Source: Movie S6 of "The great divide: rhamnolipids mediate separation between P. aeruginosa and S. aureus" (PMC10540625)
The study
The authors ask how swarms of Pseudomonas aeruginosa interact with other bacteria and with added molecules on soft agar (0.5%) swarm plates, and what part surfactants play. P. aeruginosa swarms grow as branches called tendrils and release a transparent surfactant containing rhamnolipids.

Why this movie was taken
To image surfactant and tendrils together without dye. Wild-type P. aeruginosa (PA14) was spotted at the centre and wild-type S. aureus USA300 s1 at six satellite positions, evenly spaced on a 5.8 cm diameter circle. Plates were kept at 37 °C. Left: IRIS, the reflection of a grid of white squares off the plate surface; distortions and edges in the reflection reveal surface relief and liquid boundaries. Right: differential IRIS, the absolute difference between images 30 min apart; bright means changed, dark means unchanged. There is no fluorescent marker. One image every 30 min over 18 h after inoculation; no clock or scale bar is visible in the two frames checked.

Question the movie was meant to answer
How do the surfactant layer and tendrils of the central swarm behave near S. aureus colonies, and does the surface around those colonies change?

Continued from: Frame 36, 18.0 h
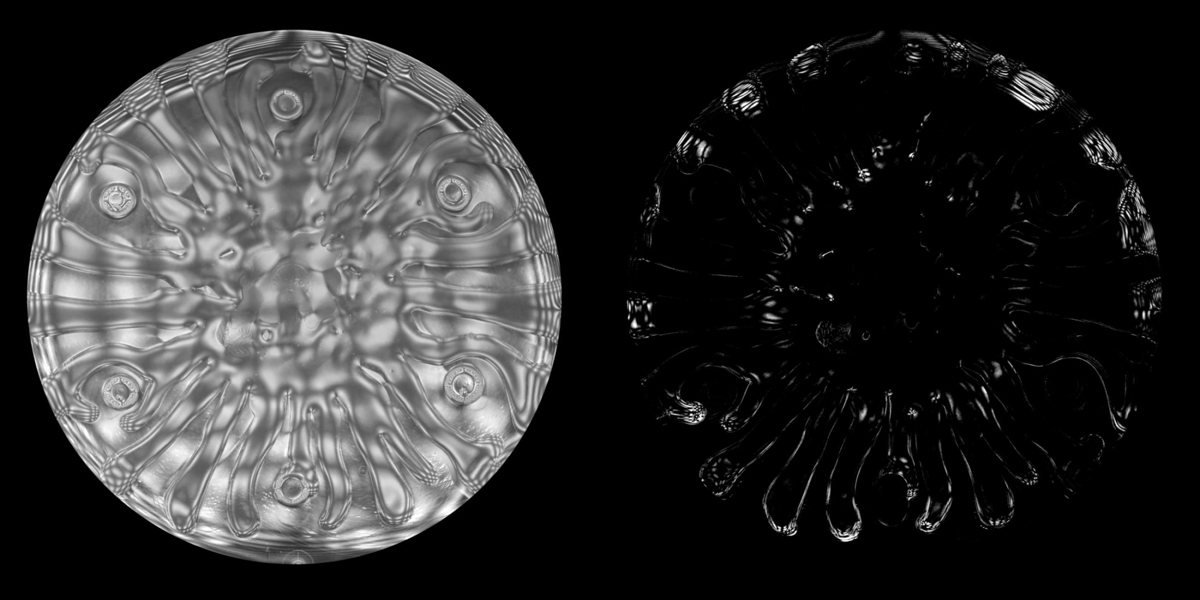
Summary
*P. aeruginosa* makes a surface-tension-lowering fluid film, and flagellated cells follow as tendrils. A small early film at 0.5 h was probably carried over with the inoculum. Swarming began between 3.6 and 4.1 h, consistent with quorum-dependent rhamnolipid synthesis. By 9.8 h the film was about 39 mm across and led the partly fused lobes by 4–6 mm; lobes then re-budded into tendrils (10.3–10.8 h).

*S. aureus* stayed in place, but from about 1.5 h a relief ring spread from each colony, ever more slowly, to about 12 mm across. PA14's film reached the rings from 10.8 h. It slowed there, by 11.8 h at all six colonies, and over the next hour or so pushed each swarm-facing edge inward from about 6 to 4 mm from the colony centre. Tendrils sped through the gaps at up to 8–9 mm/h (12.3 h). Near colonies they bent or split (12.9–16.5 h), often only 1–2 mm from the colony's edge, and slowed at the plate wall by 18.0 h.

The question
The movie answers the behaviour clearly and the mechanism only partly. *S. aureus* alters the surface around itself well before the swarm arrives. The film is slowed and displaced by these zones, leaving six interruptions in the differential at 11.8–12.3 h, and closes around them from behind (14.4–16.5 h). The zones yield: each far side kept its full size until the film arrived, then also shrank, ending near 4 mm at the side colonies. Tendrils follow the displaced boundary, and no tip visibly overruns a colony.

A fixed raised rim explains a moving boundary poorly; two fluid films pressing on each other fit better. Secreted phenol-soluble modulins, surfactants known to help *S. aureus* spread over wet surfaces [PMC3436756], would fit, but nothing here identifies the substance. In the study's companion movies, silicone-oil drops, with no cells, also interrupt the film and steer tendrils, whereas domed ΔrhlAB *P. aeruginosa* colonies are reached by the film and by tendrils. Relief alone therefore seems insufficient and a signal from living cells unnecessary. Water drawn from the agar, or sensing by PA14, remain possible.

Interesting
1. Deflected tips kept moving at about 7 mm/h (13.4 h) within 1–2 mm of a colony edge, while head-on bottom tips slowed. Tendrils may follow fluid flow, driven by surface-tension gradients or by pressure from water entering the swarm [PMC10540860], rather than meet an inhibitor; moderately sure. Tracer beads, purified modulins without cells, and modulin-deficient *S. aureus* would test this.

2. PA14 lobes fused into a rim (9.8 h), then re-budded into 18–20 fingers; late tendrils converged without visible fusion (16.5–18.0 h), while head-on tips split in two at the upper-right, lower-left and bottom colonies. The balance between fluid supply and tip advance may set whether branches merge or divide. The sequence is clear, the cause a guess. Height profiling with controlled rhamnolipid expression would help.

3. Each zone shrank only where PA14's film touched it, quickly at first and then slowly. The retreat is clear in the images; the reason is not. PA14's film may have the stronger spreading pressure, or the modulins may dilute. Surface-height maps and time-resolved mass spectrometry around the colonies would distinguish these.

